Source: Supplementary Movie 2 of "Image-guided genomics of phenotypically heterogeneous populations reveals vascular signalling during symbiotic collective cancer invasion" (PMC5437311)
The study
The authors grow human non-small cell lung cancer cells as 3D spheroids, embed them in a matrix, and film how cells move out of the spheroid. They ask whether cells at different positions among the invading cells differ in behaviour, and developed an image-guided way to pick out and grow chosen living cells.

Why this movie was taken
It repeats, in a second lung cancer line (H1792), basic live imaging first done in H1299 cells. One H1792 spheroid is embedded in Matrigel; no drug or knockdown is mentioned. The view is a single grey panel that looks like transmitted light, so no colour marks any cell type or protein. The large dark round body is the spheroid. Filming began after about 18 h of invasion. The frame interval for this movie is not stated (other live spheroid imaging in the paper used 10 min), and no clock or scale bar is visible in the frames supplied. Identification rests on the caption, the file order and the first frame.

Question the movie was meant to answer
How do H1792 cells at the spheroid edge behave in the surrounding matrix over time, and how do cells at different positions move relative to one another?

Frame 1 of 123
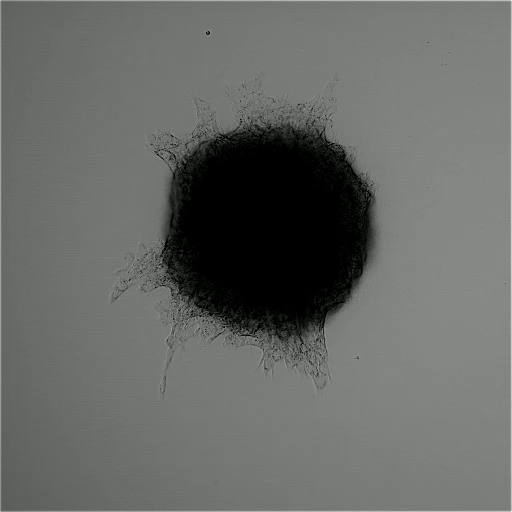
The H1792 spheroid is a packed ball of lung cancer cells, too thick for light to pass through its core, held in Matrigel, a gel rich in laminin and collagen IV that resembles basement membrane. Cells at its rim can grip this matrix through adhesions such as integrins, push out actin-driven protrusions, and pull with actomyosin; cell-cell junctions can keep followers attached to the cells ahead. In other carcinoma models, leaders at the tip exert traction and open or remodel a path that followers use. The movie asks whether cells at different positions in these groups behave differently, and whether they keep their places.

After about 18 h, invasion is already under way but uneven. Broad multicellular sheets taper into pointed tips along several sectors of the rim, while the flank on one side stays nearly smooth, so probably only some edge cells have begun to lead, or local matrix contact differs. One slender strand extends far ahead of its neighbours yet seems still joined to the sheet behind it, and almost no cells lie free in the gel, which fits collective invasion rather than single-cell escape. Without labels, a still frame cannot identify leaders by molecular state or show whether tips are advancing or retracting.

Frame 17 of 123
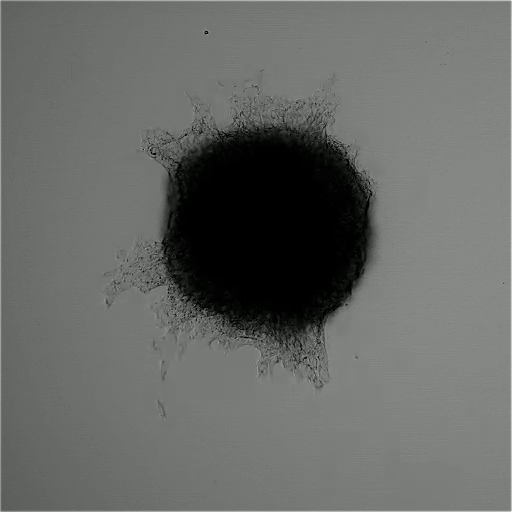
The slender strand has stopped holding together as a continuous chain: its foremost cell has kept moving outward while the cells behind lagged, leaving a spindle-shaped cell alone in the gel with at least one elongated cell trailing in the same line. The gap opened early in the interval, and the front cell then moved farther away. Probably its traction on the Matrigel exceeded what the thin cell-cell contact could bear, or that junction was let go; a tether too thin or out of focus to see remains possible. The file behind it fits followers using a track the leader opened, though shared direction alone does not prove this.

The earlier reading of purely collective invasion therefore needs softening, since this line can also shed cells from a tip. Elsewhere the broad sheets stay attached and gain little ground, the lower tips roughly hold position, and the smooth flank still sends out no sheet, so leading remains local.

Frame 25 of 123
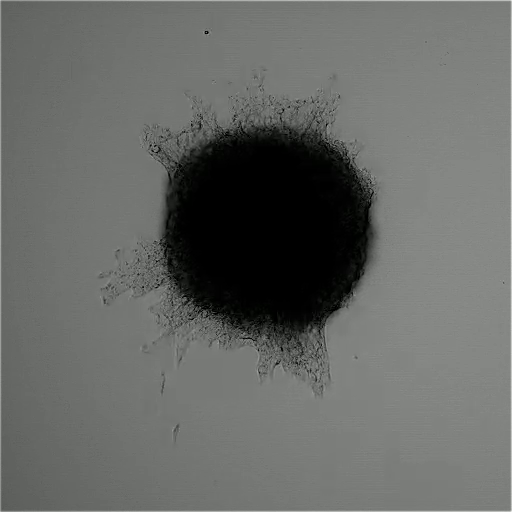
The detached leader moves in a burst rather than a steady crawl: within about three frames soon after the interval begins it pulls in its rear, shrinks to a small ball and shifts outward at roughly three times its earlier pace. It stays round for about four frames while drifting only slightly, then stretches into a spindle again with its axis tilted the other way. Probably rear adhesions let go while cortical tension was high, so the body snapped forward, and the cell then rebuilt polarity and grip along a new direction. Mitotic rounding is the main alternative, but the outline simply returns to its former size and two daughters cannot be resolved.

The elongated cell behind it advances by roughly half as much, so the gap widens; it stays spindle-shaped and aligned with the earlier path, consistent with following a track but not proving it. Nearer the spheroid, the sheet sends a thin process sideways, off that line.

The attached sheets mostly remodel their edges. The broad side sheet splits into several short fingers and the lowest tip gains a little ground, suggesting competing protrusion sites, while the smooth flank still does not invade.

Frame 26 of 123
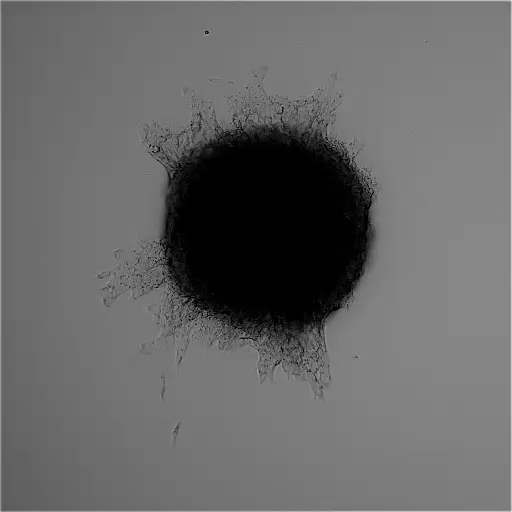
The invading cells barely change over this single frame step. That contrasts with the leader's recent rounding, which took only a few frames, so quiet phases and sudden shape changes alternate in these cells. The detached leader keeps the tilted spindle shape it regained and looks slightly longer at both ends, with little net movement. That would fit a cell re-establishing grip and stretching along its new axis before its body moves, but fine image detail is refreshed across the whole field in this frame, so faint cell ends may only have become visible. The same caution applies to the elongated cell behind it, which seems to reach a little farther outward along the old line; the two stay clearly separate.

The attached sheets keep the same fingers and tips, and the smooth flank still sends out no sheet, so the cells leading invasion have not changed. The altered grain in the spheroid's dark rim belongs to that field-wide refresh, so it is not evidence of cells rearranging there.

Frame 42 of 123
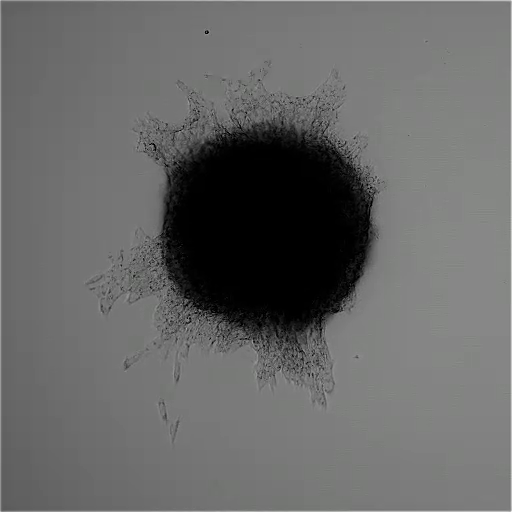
Invasion now shifts from the lone leader to the cells behind it. The detached leader has stalled: it keeps its spindle shape but gains no ground, so the regripping suggested earlier did not lead to sustained crawling. The trailing cell shortens, then stretches again and advances until its front lies beside the leader's rear, reversing the earlier widening gap. Its continued use of roughly the same line fits an already opened track, though attraction to the leader is possible and contact cannot be confirmed.

The sheet's sideways process has become a long, spear-tipped strand, extending mostly in the first half of the interval and still apparently joined at its base. A neighbouring strand also lengthens. New tips can therefore take up leading, probably where protrusion and traction become locally stable. The side sheet and several upper and lower tips advance modestly while staying attached, so collective invasion still dominates; the smooth flank remains without a sheet.

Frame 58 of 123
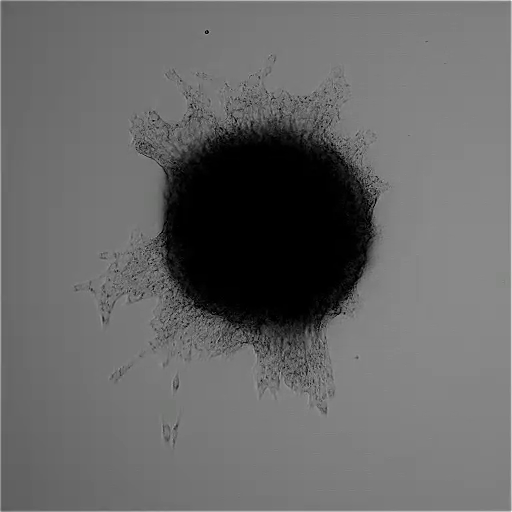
Positions within the invading groups now prove changeable. The trailing cell catches the stalled leader in the first half of the interval and then stays alongside it, so their front-and-back order is lost. Its slowing suggests that it relied on the existing path and meets untouched Matrigel there, though cell-cell contact could also hold it.

The new spear-tipped strand's front cell probably enters division. It shortens into a sharply outlined ball for about five frames, shows a cleft-like texture as rounding ends, then elongates along the same axis and ends broader than before, with two parallel ridges. Loss of matrix grip could also round a cell, but would not explain the wider, doubled outline; separate daughters are not yet clear. The link behind thins during rounding and seems visible again at the end. In the neighbouring strand, the tip cell parts from the sheet and becomes a lone spindle, so the early detachment was not unique.

The side sheet's two leading fingers and several upper tips advance while attached. The rim opposite the side sheet, smooth until now, begins to send out short ragged groups, so collective invasion is spreading to new sectors.

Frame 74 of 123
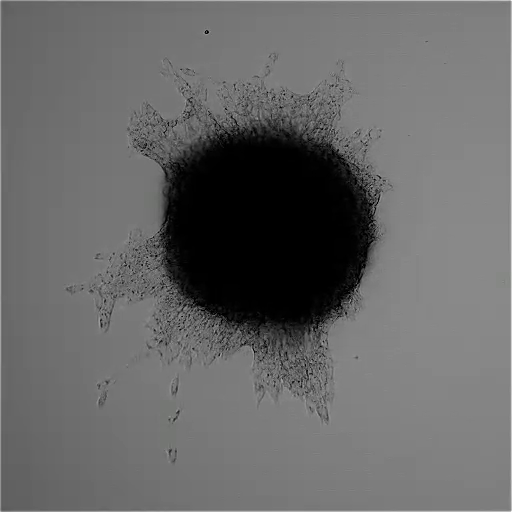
The follower now overtakes the original leader. The two cells lie side by side through the first half of the interval, with separate outlines. The former follower then bends a protrusion around the leader's front and moves ahead, while the leader shifts back toward the spheroid along the old line. A thin thread joins them briefly and snaps, so any adhesion was temporary. The opposite movements suggest repolarisation after contact, perhaps contact inhibition of locomotion; EphA-driven repulsion has been described between prostate cancer cells (PMC4058079) but is untested here. Moving back is probably easy along a track already opened. The newer lone spindle behind them barely advances.

The spear-tipped strand gives way around mid-interval. The link behind fades to faint fragments, and the thickened front resolves into two bodies side by side: one becomes a spindle that turns off the former axis and moves outward, the other stays. Coming after the rounding, this favours two daughters of one division, though a second strand cell could have drawn level. This is a third tip to separate, so slender strands here seem prone to breaking.

The side sheet's fingers, the lowest tip and some upper tips advance while attached, so broad groups keep cohesion better.

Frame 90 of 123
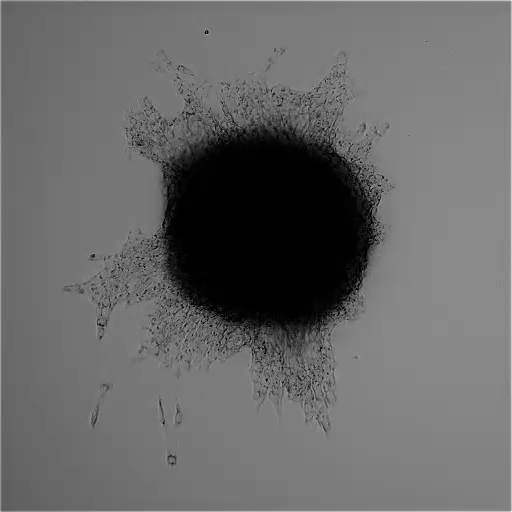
The detached cells keep trading places, which argues against a fixed leader-follower order once they leave the sheet. The former leader, which had turned back, contracts and steps sideways off the shared line, then turns outward again and sends a long, thin thread toward the outermost cell. Its body afterwards pulls back toward the spheroid and stretches into a long spindle while the thread persists, so it seems to keep contact, or a retraction fibre, as it reverses. The newer lone spindle holds still at first, then moves outward in the second half until it lies beside that cell. The opened track freed by the sidestep may have let it pass, though contact could equally have triggered the sidestep. The outermost cell gains little ground and, in the last frames, contracts into a dark, compact body; approaching division or loss of grip could do this.

The two bodies from the spear-tipped strand stay distinguishable. The rear one hardly moves while the front one pushes outward along its new axis, and the bridge between them lengthens and thins, as expected of two cells pulling apart.

The side sheet's outward finger and the lowest tip extend modestly while attached, so group invasion continues in parallel.

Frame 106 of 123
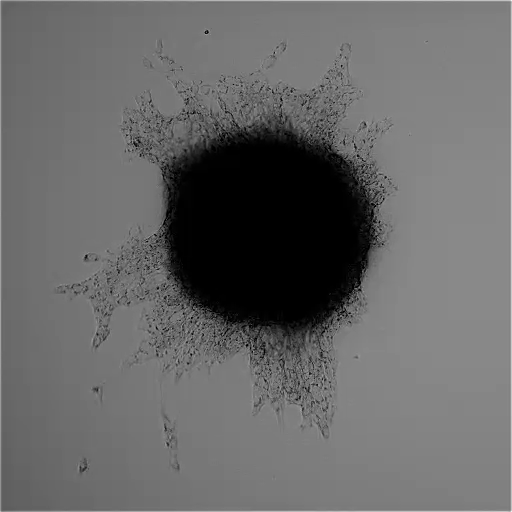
The outermost detached cell probably divides. Its dark, compact body enlarges early in the interval and pinches at the waist into two similar lobes, one staying at the front and one extending back toward the cells behind. Rounding followed by lengthening and constriction fits cytokinesis, and cells in 3D collagen can divide without rounding fully (PMC4872764); squeezing through the gel is the alternative. The two spindles behind then close up and all merge into one narrow file along the old line, probably four cells. Renewed adhesion would help, but overlap alone cannot show it. The faint trace from the file's rear toward the sheet leaves the former leader's tail, so it is probably a retraction fibre.

The bridge between the two bodies of the broken strand gives way in the first frames. The front body keeps a tapered tail, then draws it in around mid-interval and moves outward about three times faster as a compact cell, suggesting that rear attachment had held it back. The rear body stays behind.

The side sheet also sheds a tip: a short upper finger's end cell becomes a separate compact body. Its main fingers advance attached. The rim opposite it now bears ragged groups, while the gap between side and upper sheets stays smooth.

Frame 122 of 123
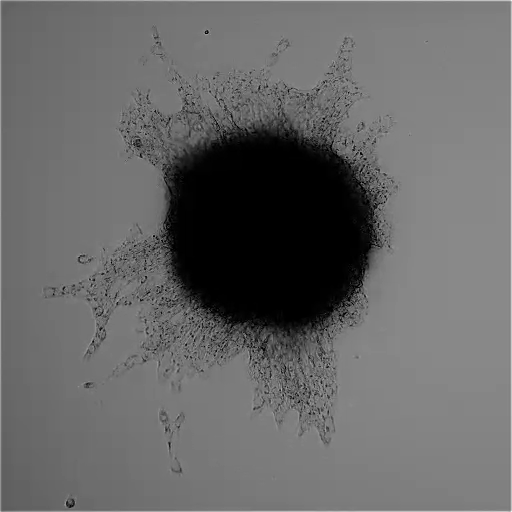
The sheets now send new strands along lines that earlier cells took, while the detached cells ahead lose coordination. Near the spheroid, a pointed strand lengthens toward the small body left by the broken spear-tipped strand, and a short process grows toward the file. The small body first draws in its tail, rounds up and drifts aside, then elongates again in line with the approaching strand. Tracks opened in the Matrigel probably guide both extensions, though soluble cues could also contribute.

The file's front gains almost no ground. Its rear opens into a fork with two arms, and the middle narrows to a dark wedge joined to the front cell by a thin link, so the cells share apparent contact but not one direction of polarity. Stretching of that link suggests tension.

The outermost body of all becomes a short spindle and covers most of its distance in that shape, then shortens, slows and ends nearly round and still. Travel thus goes with elongation here; the late rounding could be lost grip, death or approaching division.

The side sheet's two fingers and the lowest tip advance attached, whereas the slender upper strand shows gaps behind its front cells. The rim opposite the side sheet keeps extending short groups; only the gap between side and upper sheets stays free of invasion.

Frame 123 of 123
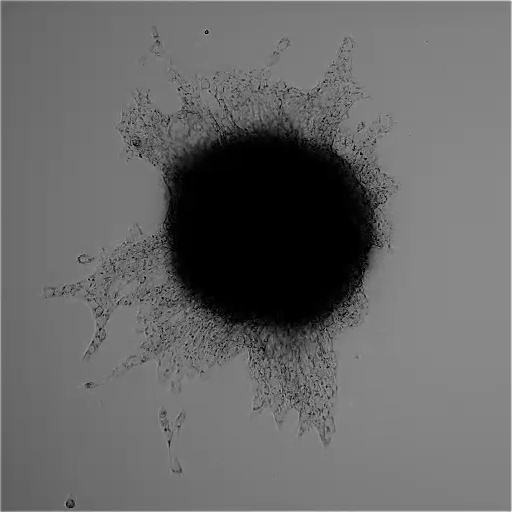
The invading cells hold nearly the same arrangement over this last single step, so the movie ends with invasion still in progress rather than at a settled endpoint. The forked file keeps its thin link to the front cell, which suggests that whatever joins them can bear the pull for now. The outermost body stays round, without the split that would support division. The small body left by the broken strand looks slightly more drawn out along its line, and a fine thread may now bridge it to the strand growing toward it, but this is near the single-frame limit.

The side sheet's fingers and the lowest tip remain attached. The rim opposite the side sheet keeps its short ragged groups, and only the gap between the side and upper sheets remains smooth. Across the movie, broad groups kept cohesion while slender strands shed cells that rejoined, separated and changed order. Position at the front is therefore not fixed among detached cells, though without labels the movie cannot show whether leaders differ molecularly from followers.

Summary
H1792 spheroids invade Matrigel mainly as attached multicellular sheets, whose edge cells probably grip, pull on and remodel the gel. The frame interval is unstated, so times are frame numbers after about 18 h of invasion. At frame 1, sheets with pointed tips already extend from several sectors; by the end the area of spheroid plus attached sheets has grown by about half. By frame 5 the front cell of one slender strand has broken free. It lunges outward as it rounds (frames 18–20), then stalls; a trailing cell draws level by about frame 50 and overtakes it by frame 72. A new spear-tipped strand forms, its front cell rounds (frames 48–51), and two bodies emerge as the strand breaks by frame 74. The new outermost cell of the first group compacts and pinches in two (frames 89–98), probably dividing; the group closes into a file by frame 106, which forks by frame 122. Meanwhile the side sheet's main fingers and the lowest tip advance attached. The rim opposite the side sheet sends out short ragged groups from about frame 58, leaving mainly the gap between side and upper sheets smooth. The side sheet sheds one tip cell by about frame 106.

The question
The movie answers this partly. It clearly shows edge cells moving out mostly as cohesive groups, with single cells also shed (frames 1, 26, 58, 106, 123). Relative position matters while a strand is intact: tip cells move ahead and trailing cells often keep to the same line. That order is not fixed after detachment: the former follower passes the original leader, which turns back, sidesteps and later rejoins the group (frames 66–106). Inside the sheets, individual cells cannot be followed, so exchange between leaders and followers there is unresolved. Without labels, the movie cannot show stable or molecular leader identity.

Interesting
1. Two detached cells meet, swap order and part in opposite directions; the retreating one later sends a thin thread toward the other, and the group closes up. This could mean contact-triggered repolarisation with reversible adhesion. EphA-driven repulsion between prostate cancer cells is known (PMC4058079). The movements are clear and the two outlines stay distinct through the swap; the cause is uncertain. Sparse nuclear and membrane labels would confirm identity; perturbing cadherins or Eph signalling would test contact.

2. A new strand grows toward a body left by the broken spear-tipped strand, roughly along its earlier line (frames 58–123). The gel may keep a path after cells leave. I am moderately confident of the alignment, less of the mechanism. Fluorescent laminin or beads would reveal tracks; laser-cut channels and protease inhibition would test whether they guide cells.

3. Two front cells round or compact and are each followed by two bodies (frames 48–74 and 89–98), so invading tip cells may also divide, and division may help break or lengthen strands. My confidence is moderate, because the outlines double but no nuclei are visible. The early leader's rounding (frames 20–23) and the outermost body's final rounding (frames 118–123) show no such doubling. Histone and cell-cycle reporters would separate division from loss of grip.

